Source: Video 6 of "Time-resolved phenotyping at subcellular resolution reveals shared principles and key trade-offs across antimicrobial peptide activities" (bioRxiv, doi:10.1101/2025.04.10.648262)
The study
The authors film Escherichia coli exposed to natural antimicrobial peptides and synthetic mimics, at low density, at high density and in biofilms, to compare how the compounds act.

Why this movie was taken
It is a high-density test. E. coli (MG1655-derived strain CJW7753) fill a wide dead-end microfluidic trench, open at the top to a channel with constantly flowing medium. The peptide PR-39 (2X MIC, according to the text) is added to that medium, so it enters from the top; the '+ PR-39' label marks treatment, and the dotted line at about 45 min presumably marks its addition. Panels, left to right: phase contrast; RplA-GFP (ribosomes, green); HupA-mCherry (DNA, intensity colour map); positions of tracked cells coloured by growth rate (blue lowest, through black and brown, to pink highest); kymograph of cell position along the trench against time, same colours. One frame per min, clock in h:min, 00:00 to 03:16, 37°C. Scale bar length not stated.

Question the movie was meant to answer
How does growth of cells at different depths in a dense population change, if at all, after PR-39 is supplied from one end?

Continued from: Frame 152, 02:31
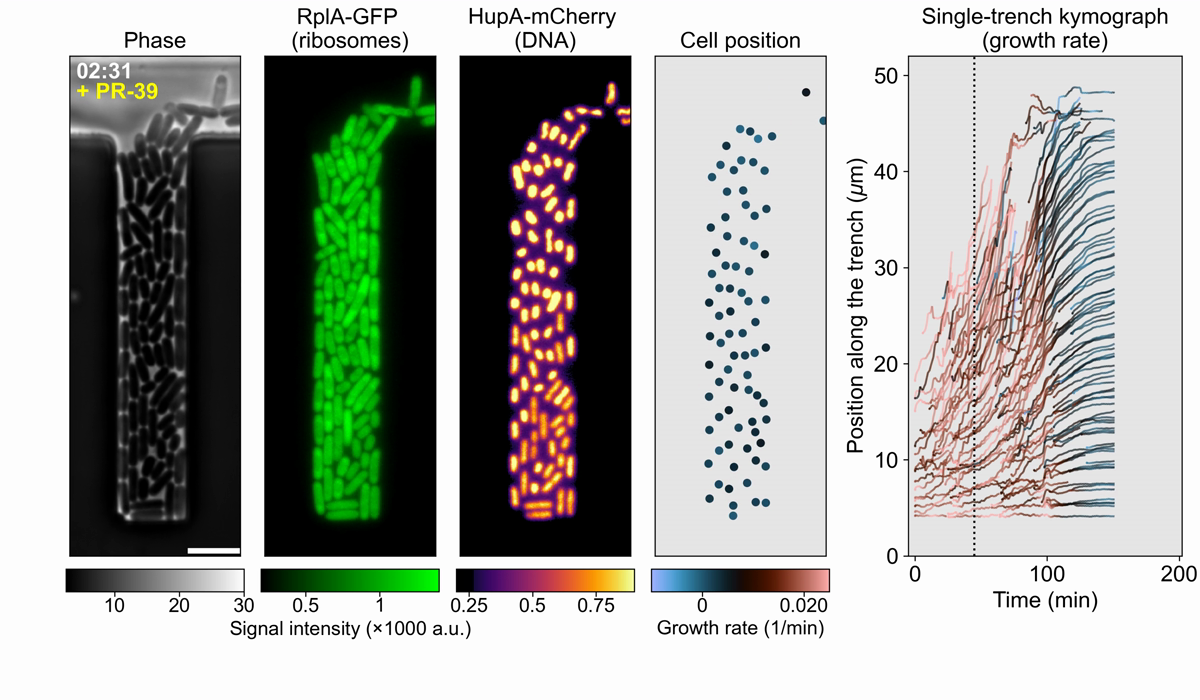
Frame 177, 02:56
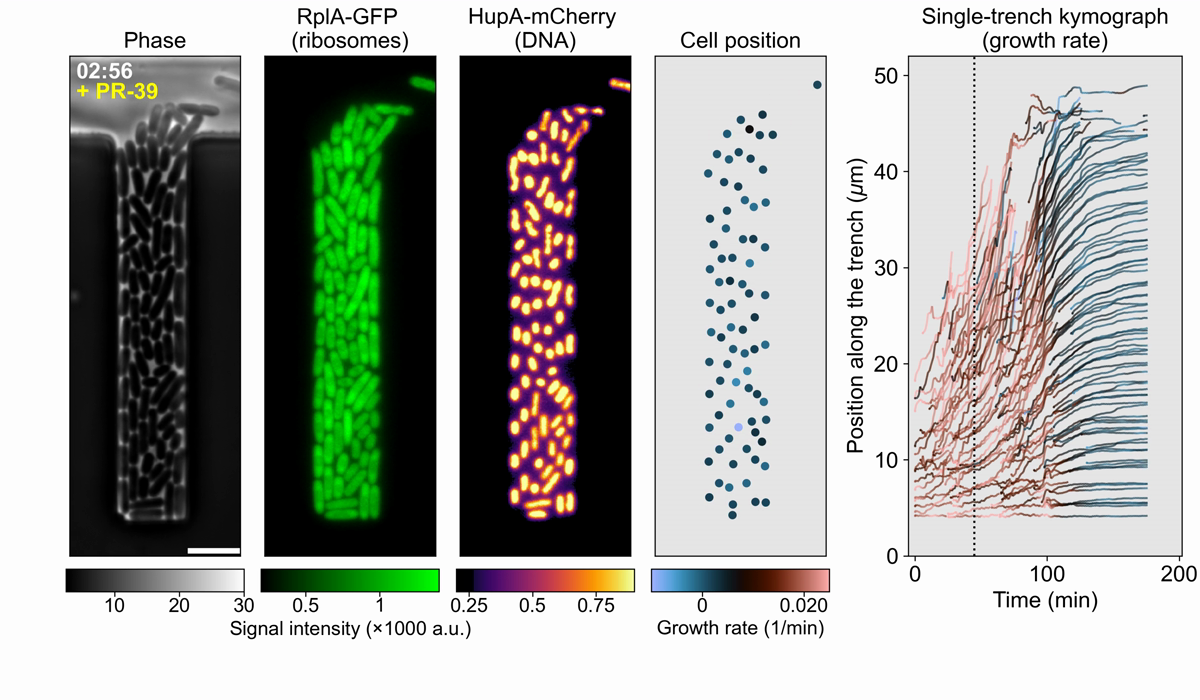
Compaction has reached the closed end, so growth arrest and DNA condensation now span the whole population. At 02:31 HupA-marked nucleoids deeper than about 20 µm were mostly longer and dimmer; now nearly all are intensely bright, including those in the crosswise cells at the bottom. The tracks are almost flat, so these cells changed where they lay. Many nucleoids at about 8-18 µm are still rod-shaped, so brightening is ahead of shortening there; mCherry maturing in non-growing cells may contribute. Neighbours at one depth also differ, so local uptake probably matters as well as distance from the mouth.

In the outer pack, where compaction came first, a third stage has begun. From about 02:40, beyond roughly 28 µm, several short nucleoids stretch out again into longer, thinner or lobed shapes, and RplA and HupA overlap more. Compaction is therefore not a fixed endpoint, though whether this is recovery or further damage cannot be told.

Most tracked cells read within 0.002 per minute of zero. One deep cell near 13 µm is an exception: it reads about -0.009 and its RplA-filled body shortens slightly, so that cell is probably shrinking.

Flow removed a few loose cells from the mouth. Retained RplA and phase-dark bodies still argue against widespread lysis, but cannot show whether the cells are alive.

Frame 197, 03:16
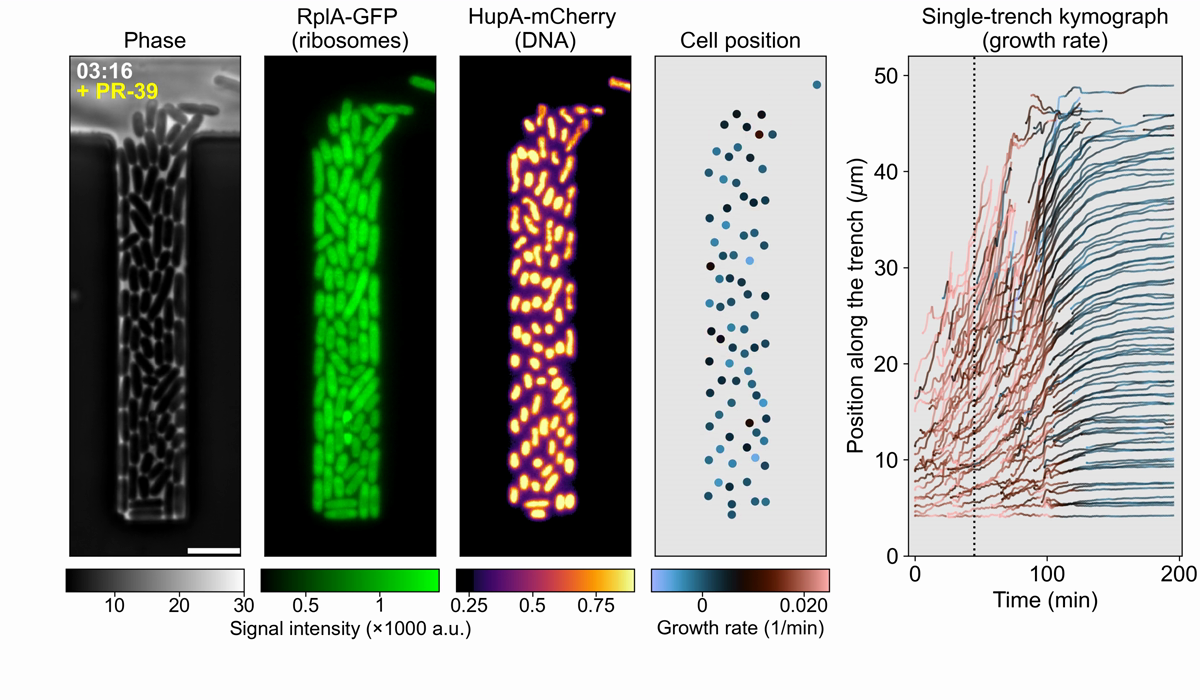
The population remains arrested 2.5 hours into PR-39 treatment: tracks stay nearly flat at every depth, and the pack has not expanded as a growing one would. In the deep cells, HupA-marked nucleoids at about 8-18 µm have become stouter and more uniformly bright, so condensation is continuing where peptide probably arrived last.

One deep cell near 13 µm, the one that had been shrinking, changes abruptly at about 03:03: its RplA gathers into two bright masses at the poles, leaving a compact nucleoid between them, and by 03:16 its body looks mottled in phase. Its neighbours stay smooth, so this is a single-cell event; a membrane failure is one possible cause, but nothing here reports membrane integrity.

Nearer the mouth the re-expansion continues and spreads inward. Nucleoids beyond 28 µm become still longer and more uneven and overlap RplA more, and the same overlap is now rising at about 22-28 µm, so decompaction follows the inward order of the earlier stages. A few cells at the mouth also read slightly positive from about 03:05, near 0.004-0.006 per minute, but they show little displacement, so neither recovery nor renewed growth is established.

Cells otherwise retain RplA and phase-dark bodies, without widespread lysis. Dense packing delayed the deep cells' arrest but did not prevent it. Only regrowth after peptide removal could show whether they survive.

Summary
In this dead-end trench, E. coli feed by diffusion from the mouth, and their combined elongation pushes the pack outward into flow that strips cells away. Before PR-39 (about 00:45), cells grew at about 0.02 per minute at all depths, slightly faster nearest the mouth. Growth continued long after addition, filling the trench by 01:15. A few cells stranded in the channel slowed first, from about 01:22. Growth fell below half its untreated rate at about 01:35-01:41 in the outer pack and 01:50-01:53 near the closed end. At 01:58 deep cells still grew at about 0.007 per minute; by about 02:30 all depths were close to zero and tracks had flattened.

The nucleoids passed through three stages, each starting near the mouth and moving inward. First, as growth slowed, HupA-marked nucleoids lengthened and RplA mixed with them, from about 01:30 outside to 01:50 or later at the closed end. Then they compacted and ribosomes separated from DNA again, near the mouth by 01:58, to about 20 µm by 02:31 and at the closed end by about 02:56. Finally, from about 02:40, outer nucleoids stretched out again. Cells kept RplA and mostly phase-dark bodies, so arrest without widespread lysis fits the known translation block by proline-rich peptides. Survival was not tested.

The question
Growth stops at every depth, but outer cells slow some 10-20 minutes before deep ones. Frames at 01:15 (growth throughout), 01:40 (about 0.007 outside, 0.019 at the closed end), 01:58 (0.002-0.005 outside, 0.007 deep) and 02:31 (near zero everywhere) show it. Track slopes alone cannot, because they add up growth from all cells behind.

The order fits peptide entering from the mouth, with uptake by outer cells delaying deeper ones. Nutrient limitation should hit the closed end first, the opposite order. In the study's movie with another compound, Tac1, in a similar trench, outer cells stop but deep cells keep growing at 0.010-0.017 per minute for over nine hours, so arrested cells at the mouth do not by themselves starve those behind. Peptide was not imaged, however, and this is one trench per compound.

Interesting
First, compaction lags slowing by roughly 25-30 minutes in the outer pack and about 40 minutes at the closed end. It may need more accumulated peptide than slowing does. I am confident of the order, less of the cause. Fluorescent PR-39, with nucleoid length measured per cell at several doses, could test it. Brightness should not be used alone, because HupA signal rose in deep cells before their nucleoids shortened.

Second, the sequence of expansion, compaction and re-expansion is not what a simple translation block predicts. Run-off of ribosomes could explain the first step, as polysome loss does after rifampicin [PMC4488752]; the later ones are open. My confidence in the sequence is good, in the mechanism low; labelling nascent protein and RNA, with a membrane-integrity reporter, would help. That reporter would also explain the single deep cell that shrank and then, at 03:03, packed its ribosomes into its poles.

Third, even cells near the mouth grew for over half an hour after addition. Replacement of exposed cells by growth and washout could protect the pack, but slow medium exchange or slow uptake could also delay it. I am unsure; a tracer dye, altered flow and SbmA-deficient outer cells would distinguish these.

